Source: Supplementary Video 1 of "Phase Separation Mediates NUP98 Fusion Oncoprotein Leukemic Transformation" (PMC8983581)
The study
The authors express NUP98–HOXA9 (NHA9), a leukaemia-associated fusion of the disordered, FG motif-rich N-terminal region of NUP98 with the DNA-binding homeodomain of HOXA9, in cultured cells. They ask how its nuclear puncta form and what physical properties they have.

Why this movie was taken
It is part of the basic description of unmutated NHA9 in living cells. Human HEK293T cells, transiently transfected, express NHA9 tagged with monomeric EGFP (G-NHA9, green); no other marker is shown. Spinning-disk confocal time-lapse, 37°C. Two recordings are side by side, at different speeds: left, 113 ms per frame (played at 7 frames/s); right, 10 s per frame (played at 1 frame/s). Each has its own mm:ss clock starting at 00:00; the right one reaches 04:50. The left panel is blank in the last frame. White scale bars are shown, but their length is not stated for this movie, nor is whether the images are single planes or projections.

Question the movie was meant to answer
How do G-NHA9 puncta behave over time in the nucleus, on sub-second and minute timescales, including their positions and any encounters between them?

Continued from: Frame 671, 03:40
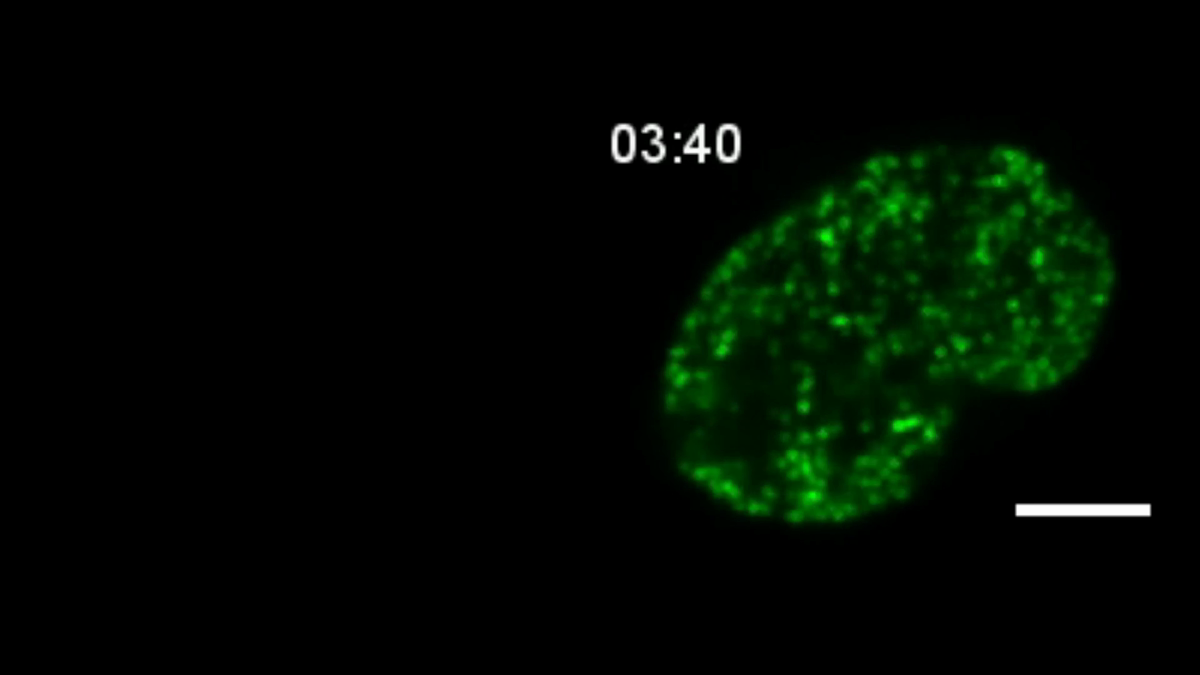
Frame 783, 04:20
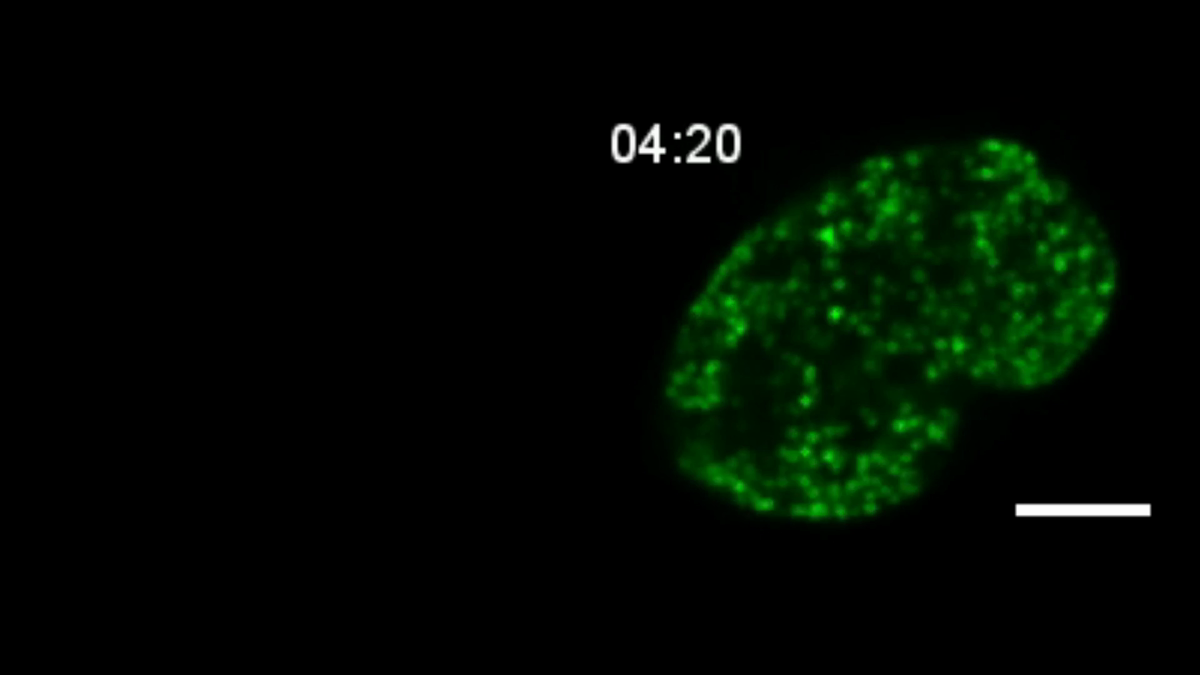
NHA9 assemblies in the right nucleus keep their neighbours for another 40 seconds, although one encounter could be mistaken for fusion. Above the dark territory, the string's innermost punctum, elongated at 03:40, becomes more compact, dims and lengthens again by 04:00, then is brighter and round at 04:10 and 04:20. Allowing for the overall fading of this nucleus, it now carries about the same signal as at 03:00 to 03:30, so the rise restores an earlier level rather than adding a neighbour's protein. Passage through focus or an overlapping neighbour moving aside explains this better, though a small fusion or exchange of NHA9 cannot be excluded.

Contacts elsewhere do not round up. In the upright row within the dark territory, the lower punctum stays distinct from those above it throughout, as expected of assemblies tethered or caged separately. The bar beside the indentation dims and breaks into unequal puncta, then looks like a short, uneven bar again at 04:20. At the rim, a hazy patch resolves into a ring of puncta around a dim centre, and the tall lower cluster loosens into separate bodies, probably through continued chromatin movement and tilt.

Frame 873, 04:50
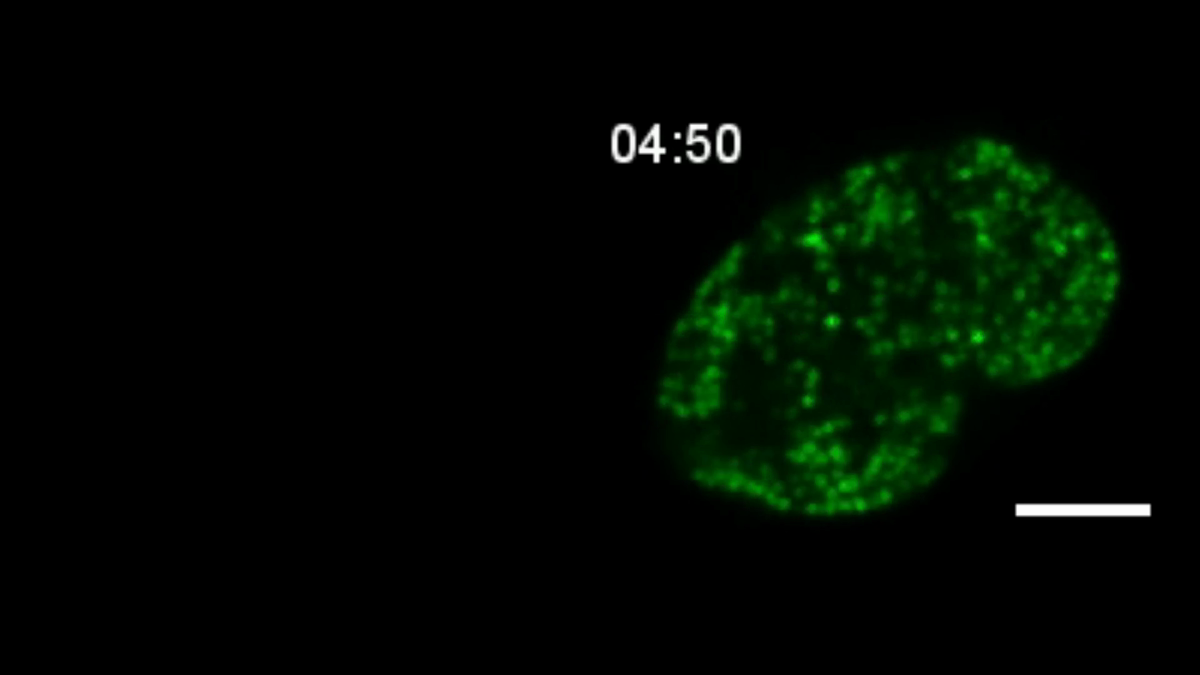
NHA9 assemblies keep their local order to the end of the recording as the right nucleus deforms again. The bright punctum at the inner end of the string, round since 04:10, stays compact through 04:50 with nearly constant signal once overall fading is allowed for. A bright punctum already stood at this address at 00:00, so one assembly has probably kept its place for almost five minutes despite changes in brightness and outline. The smaller puncta above it keep their sequence, although the gap to the nearest one widens, as flexible chromatin could allow. In the upright row below, the lowest punctum remains distinct from its neighbours.

Beside the lower lobe's outer corner, the margin draws inward and its puncta form an uneven band. The nearby ring loses its clear centre on one side. Two bright puncta at the top of the tall cluster stay separate through 04:50, although one becomes dimmer and broader. Crowding or tilt could explain these changes; neither group rounds up.

Across nearly five minutes, local motion and contacts without a resolved merger favour tethered or caged assemblies, without showing whether their interiors are liquid.

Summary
NHA9 joins a disordered, FG-rich NUP98 segment, which can self-associate, to a homeodomain that binds DNA. About 200 small puncta are already visible in each nucleus at 00:00, so formation is not seen. They crowd some regions and avoid large dark territories, probably nucleoli, which NUP98–homeodomain fusions avoid in other cells [PMC4816316].

In the left nucleus, the same clusters border the same territories for about 22 seconds, and puncta move only locally. In the right nucleus, over 04:50, puncta keep much of their local order while the nucleus deforms: a notch on one side shallows by 00:10 and is gone by about 03:30, while the opposite indentation first smooths, then deepens. Neighbours repeatedly crowd, overlap and separate. An interior pair stays bar-shaped from 00:20 to about 02:30, apart from a dim spell at 02:00, then opens at 02:40. A compact rim cluster opens at 02:30. Two apparent mergers (02:10 and 04:10) show no gain that would indicate pooled protein. One isolated punctum can be followed at almost the same address from 00:00 to 04:50. The right nucleus loses about 36% of its fluorescence, probably by bleaching; faster changes in single puncta more likely reflect movement through focus. Overall, this favours assemblies tethered to chromatin or caged by it, with their internal fluidity unknown.

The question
Largely answered for position, partly for encounters. On the left, a typical punctum moves about 0.5% of the nuclear diameter in one second and 0.8% in five, then levels off near 1% between 10 and 20 seconds, about a third of a punctum's apparent width. Steps between 113 ms frames are smaller still and near the tracking error. Contacts there do not round up: a three-lobed body beside the rim keeps its lobes for 22 seconds, and a round punctum touching an elongated one fades at about 00:16 without its neighbour brightening. Over minutes, puncta are carried with the deforming nucleus, and encounters are mostly reversible or do not round up (right, 00:20–02:40, 02:20–02:30, 02:50–03:40).

The same study's movies of the mutant that cannot bind DNA help interpret this. One touching pair merges and becomes nearly round within about four seconds of starting, but another appears side by side for about 100 seconds first. Long contact therefore does not exclude a liquid. Mutant droplets also stay near their places over ten seconds, so local motion alone does not prove tethering. That mutant forms fewer, larger puncta [PMC9580871], which suggests that DNA binding keeps NHA9 assemblies small and separate. Rare fusion remains possible here, because puncta are near the resolution limit, depth shifts and chromatin is unlabelled.

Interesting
1. Puncta remain numerous and small: after allowing for fading, about 215 are detected in the right nucleus at 00:00 and about 205 at 04:40, with no increase in apparent width. Chromatin may limit their growth, as simulations suggest for nucleolar droplets [PMC8613291]. Moderate confidence, since five minutes is short. Track sizes in 3D for hours, comparing NHA9 with the DNA-binding mutant.

2. Puncta line much of the nuclear edge in a beaded row, clearest in the left nucleus. They might associate with peripheral chromatin or, through FG interactions, with nuclear pores. The row is clear, but its cause is a guess, because an optical section through peripheral puncta could look similar. Co-image lamin and a pore protein at super-resolution.

3. The right nucleus's indentation roughly doubles in depth between 00:50 and 04:50, to nearly a tenth of the nuclear length, with puncta on both sides. Cytoskeletal forces or cell movement may be folding it. NHA9 itself could contribute, since NHA9-expressing HeLa cells had deformed, lobulated nuclear envelopes [PMC4816316], an effect that largely depends on RB [PMC8616146]. This movie has no cell without NHA9 for comparison, and tilt may contribute. Image lamin and actin in 3D in cells with and without NHA9, and perturb actomyosin.

